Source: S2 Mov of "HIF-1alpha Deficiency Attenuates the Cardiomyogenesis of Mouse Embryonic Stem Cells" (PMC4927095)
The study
The authors let wild-type (line R1) and HIF-1α knockout mouse embryonic stem cells differentiate spontaneously as embryoid bodies. These are kept in suspension for 5 days, then plated on gelatin-coated dishes in serum-free medium with insulin-transferrin-selenium for up to 15 more days. The authors compare cardiac markers, cell structure and contractile activity between the two genotypes.

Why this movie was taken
It is the HIF-1α knockout example of the recordings used to assess contractile activity; S1 Mov is the wild-type counterpart. Single panel, phase contrast, no fluorescent marker, so brightness and texture reflect only cell shape and thickness. Filmed with a digital camera on an inverted microscope at room temperature. Original recordings lasted about 5 min per sample and were analysed with the CBAnalyser software. The exact day of differentiation, frame interval and scale are not stated for this clip, and no clock or scale bar is visible in the frames supplied.

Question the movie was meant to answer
Is there contractile movement in this knockout culture, and if so, where in the field, how often and how regular?

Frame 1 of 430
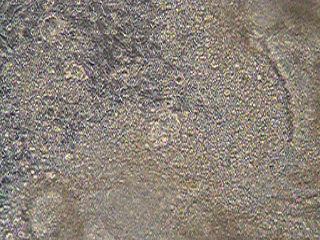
The HIF-1α knockout stem cells have grown out from plated embryoid bodies into a dense, multilayered culture. Closely packed small cells make a granular sheet, with elongated, fibre-like cells running through part of it. A curved ridge or fold borders the sheet on one side, and the smoother, blurred areas beyond it are probably thicker tissue lying out of the focal plane. Without a marker, none of these cells can be identified as cardiomyocytes by appearance alone.

In other embryoid body cultures, mesoderm-derived cardiomyocytes arise in patches among many other cell types. Pacemaker-like cells depolarise spontaneously, gap junctions pass the action potential on, and calcium entry with release from the sarcoplasmic reticulum lets myosin pull on actin in the sarcomeres. A coupled patch then shortens together and drags its passive neighbours, so displacement can extend beyond the muscle itself.

HIF-1α is a transcription factor best known for switching on glycolytic and angiogenic genes in low oxygen, and it has been implicated in heart development. The test here is whether cells lacking it still build working, coupled muscle. This single frame gives the tissue's layout but cannot show whether it is at rest or mid-contraction; repeated, local, reversible displacement would be the evidence of beating.

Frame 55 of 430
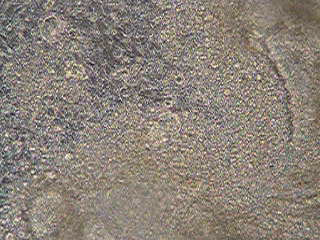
A small patch of the knockout tissue is beating. It relaxes from one contraction as the clip opens, then contracts and recoils around frames 20 and 39; by frame 55 it is at rest between beats. The active site is the bright cell group with the curved edge, just beneath the small cell at the end of the fibre-like strip. At each beat, cells on the strip side and in the granular sheet on the opposite side are pulled toward this group and then released. The movement is slight, at most about a tenth of a small rounded cell's width, so it is easily lost in the video noise.

Brief, local displacement that reverses and returns is what cardiomyocytes would produce when an action potential admits calcium and the sarcomeres shorten. In other mouse embryoid bodies, spontaneously beating areas contained α-actinin-positive cardiomyocytes (PMC8721037). No marker confirms that identity here. The curved ridge and the rounded clusters farther off stay still, so most of this field is passive or non-muscle tissue.

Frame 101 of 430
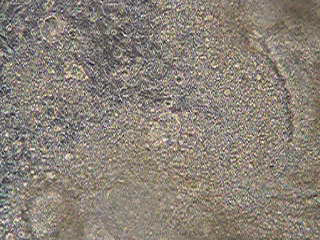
The knockout patch keeps beating, with contractions around frames 58, 77 and 96, and has relaxed again by frame 101. The bright group beneath the strip is the only place that moves each time; the compact cluster farther along the strip and the curved ridge hold their positions. The gaps between beats are close to 19 frames, so something is pacing this muscle at a steady rhythm.

Each recoil brings the cells back to the same place, so the patch is cycling fully between contraction and rest and is not sliding into contracture. In other mouse stem-cell-derived cardiomyocytes, spontaneous beating depends on L-type calcium channels and the sodium-calcium exchanger, with calcium release from the sarcoplasmic reticulum adjusting the rate (PMC6042741). A similar spontaneous oscillator is probably working here without HIF-1α, although the movie shows only the mechanical result and neither the voltage nor the calcium.

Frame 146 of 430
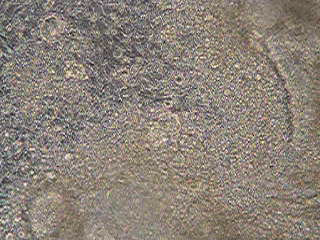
The knockout patch contracts twice more, around frames 116 and 135, and is at rest by frame 146. Each contraction is a twitch: the bright group beneath the strip reaches its full displacement in about two or three frames, stays more than half displaced for about four, and drifts back over the next few. The cells are therefore shortened for only about a fifth of each cycle, which is why widely spaced views mostly find them resting.

This fast pull and slower release fits the usual order in heart muscle, where a sudden rise in calcium switches on myosin and relaxation waits for pumps and exchangers to clear it. That order is known from other cardiomyocytes and is only inferred here. The compact cluster beside the fibre-like cells does not move with the twitches, so the softening of its edge is not shortening and it lies outside the working muscle.

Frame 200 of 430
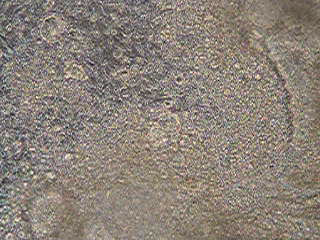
The knockout patch goes on beating, around frames 154, 173 and 192, and is resting again by frame 200. The fibre-like cells beside it are informative because elongated, aligned cells are where one might look for muscle. Yet the middle of this strip barely shifts during the beats. Only its end, next to the bright group, is tugged a little toward that group, while the small cell there and the curved edge just beneath it swing outward and return.

The shortening therefore comes from the bright group beneath the strip, and most of the strip appears to be passive. Its cells could be fibroblast-like or other stromal cells, which embryoid body outgrowths commonly contain and which hold steady tension without twitching. They might instead be quiet muscle that the excitation does not reach. Cell shape alone has been a poor guide here: the rounded, clustered region does the visible work.

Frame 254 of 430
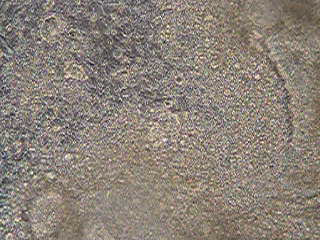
The knockout patch keeps its rhythm as the clip passes its midpoint, contracting around frames 212, 231 and 250 and relaxing by frame 254. Successive beats throughout the clip so far have been about 19 or 20 frames apart, with no skipped or doubled beats. This regularity suggests that one dominant pacemaker site drives the patch and that its excitation captures the muscle every time; unstable firing or failing conduction would have left gaps or varied pulls.

The movement stays centred on the bright group and the curved edge beneath the small cell at the strip's end. The packed granular cells reaching toward the ridge change only in fine texture, without a shared direction, except those nearest the group, which are drawn in and let go. The rate cannot be given in beats per minute because the frame interval is unknown, and room temperature would probably slow it.

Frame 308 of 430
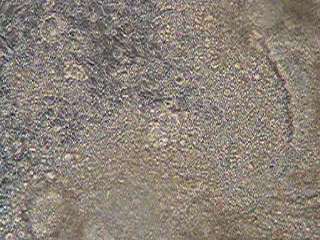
The knockout patch contracts around frames 270 and 289, and frame 308 catches it near the height of another beat. The pull has a direction: along a line running from the end of the fibre-like strip through the bright group into the granular sheet, the cells draw together by about 1 to 1.5%. Across that line they spread apart, carrying the curved edge outward. This is what muscle of nearly constant volume does when it shortens along one axis and thickens across it, so some of the sarcomeres here are probably aligned.

The thicker, blurred tissue around the sheet does not share the movement. In other embryoid body cultures, beating areas often lie in or near dense outgrowths, but here the ridge and the rounded masses remain still. The surrounding sheet, anchored to the dish and to itself, appears to absorb the force within a short distance. A weakly beating patch deeper and out of focus remains possible.

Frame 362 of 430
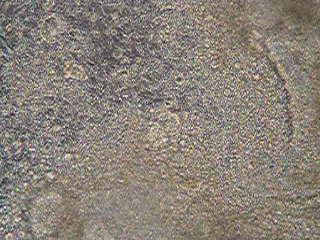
The knockout patch beats around frames 327 and 346 and is at rest at frame 362. Its contractions are about as large as those earlier in the clip, and the pauses between them have not lengthened, so the muscle shows no sign of fatigue. Clusters around it keep their outlines and no gaps open in the sheet, so the tissue is also bearing this repeated pull without detaching.

Steady work of this kind requires a continuing supply of ATP for myosin and for clearing calcium. HIF-1α is known for promoting glycolytic genes, and deleting it in cardiac myocytes reduced heart contractility and glucose-metabolism gene expression (PMC6104135). These cells evidently meet the demand of small, regular twitches without it over this clip, perhaps by oxidative metabolism or by remaining glycolysis. Whether they could sustain stronger or faster work, or beat as strongly as wild-type cells, cannot be judged from this field.

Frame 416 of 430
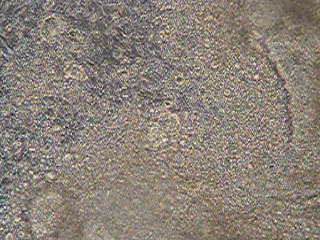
The knockout patch contracts around frames 366, 386 and 404 and is at rest again by frame 416. The clip so far contains 22 beats, counting the one already ending at its start, all from the bright group beneath the end of the fibre-like strip. They recur every 19 frames or so, varying by only about one frame in either direction, which is a regular rhythm.

Within the patch, the flanking cells on both sides start to move within a frame or so of one another and return together. The muscle cells there are therefore acting as one coupled unit, probably through gap junctions, and excitation crosses the patch too fast to be followed here. Neighbours dragged by one contracting core would look much the same, so calcium imaging would be needed to count the excited cells. HIF-1α is evidently not essential for building a rhythmic contractile site, but one small patch cannot show whether its loss changes how many such sites form.

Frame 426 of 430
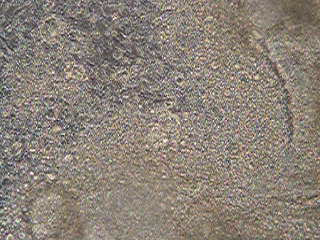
The knockout patch beats once more near the end of the clip. The bright group beneath the strip begins to contract around frame 422, is displaced at frames 423 to 425, and appears to be relaxing at frame 426. This beat comes about 19 frames after the previous one, so the pacing has held to the end. The ridge and the tissue beyond it again stay in place.

The granular sheet's texture also changes abruptly between frames 425 and 426, almost everywhere at once and without a matching displacement. A contraction instead begins in the excited patch, pulls its neighbours in and releases them, so this sudden change is most likely a compression refresh that happens to fall during the beat. It makes the start of relaxation harder to follow in this last stretch, but the contraction itself had already appeared before it.

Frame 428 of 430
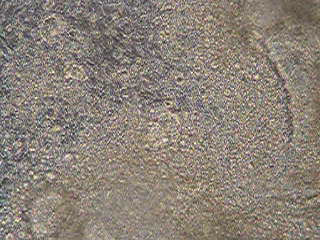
The knockout patch finishes relaxing over these consecutive frames. The bright group beneath the end of the fibre-like strip settles back to its resting position by frame 428, as calcium is presumably cleared and the stretched neighbours pull the shortened cells out again. The ring-shaped cluster and the ridge show no matching movement, so the recoil stays as local as the contraction was.

No new beat begins here, as expected so soon after the last one: the membrane must recover and depolarise again before the next action potential. The granular sheet continues to change in texture broadly and without a shared direction, which points to noise or re-encoding. Movements as small as this patch's are hard to judge frame by frame against that flicker, so the return to rest is less certain here than in earlier beats.

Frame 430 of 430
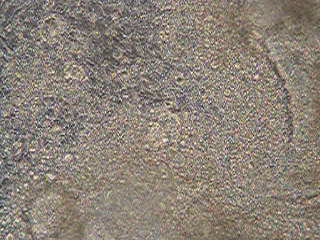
The knockout patch is at rest as the clip finishes. The bright group beneath the end of the fibre-like strip shows no new contraction in these frames, which fall only a few frames after its last beat and well inside the usual pause. This is the interval in which the muscle is relaxed and, in other spontaneously beating cardiomyocytes, the membrane slowly depolarises toward the next action potential.

The bright rounded cells beside the smoother, thicker tissue change in outline and brightness from frame to frame but keep their spacing, so they are not contracting; the flicker is most likely noise or re-encoding. The ridge also stays in place. Stillness here therefore means rest between beats in one small patch, and inactivity elsewhere in the field. The clip shows that cells lacking HIF-1α can complete the steps to rhythmic beating: probably cardiac commitment, sarcomere assembly, spontaneous excitation and coupling. It cannot show how efficiently they do so.

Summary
The HIF-1α knockout cells have built a dense outgrowth: a granular sheet of small cells, a strip of elongated cells, ring-like clusters and a curved ridge beside blurred, probably thicker tissue. One small patch in it beats. The patch is the bright cell group with the curved edge, just beneath the small cell at the end of the strip. Cells draw together by about 1 to 1.5% along a line from the strip's end into the granular sheet and spread apart across it, then recoil, as muscle would when shortening along one axis and thickening across it.

Twenty-three beats occur in 430 frames, including one already ending at frame 1 and the last around frame 424. Each holds the patch more than half displaced for about four frames, a fifth of the cycle. Their size and spacing stay steady, with no contracture, fatigue or detachment. The abrupt texture change from frame 426 is a compression effect. The muscle is probably spontaneously active, coupled cardiomyocytes, but no marker confirms this.

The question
Yes, the knockout culture contracts. The movement is local, repeated and reversible, and centred on the bright group; displacement is at most about a tenth of a small rounded cell's width and fades within roughly a third of the field's width. Beats come every 19.2 frames on average (range about 18.8 to 20.0), a very regular rhythm with none missed. The rate in beats per minute cannot be given because the frame interval is unknown. In the wild-type recording (S1 Mov), most beats were about 17 frames apart, with a brief run of shorter intervals; movement was nearly four times as large at its strongest and spread over much more of the field. These are two single fields with different tissue layout, so they show that HIF-1α is not essential for beating here but cannot establish a genotype difference. That needs replicate fields and cultures.

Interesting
1. The beating patch is small and surrounded by still tissue. There may be few cardiomyocytes, or more that are held by the adherent sheet. I am confident of the location and unsure of the cause. Staining for α-actinin and troponin T, with calcium imaging of the same field, would separate these.

2. The elongated strip hardly moves, although its end is tugged by the patch. Its cells are probably stromal, but could be muscle that excitation does not reach. I am confident that most of it is passive here. Vimentin and troponin T staining, with electrical pacing, would test this.

3. The rhythm is steadier than in the wild-type clip, which had a brief run of shorter intervals. This could reflect a single pacemaker in a small patch, chance, or genotype. I am confident of the timing but would not credit HIF-1α loss. Long recordings from many fields, with calcium or voltage imaging, would show whether pacemaker number or stability differs.

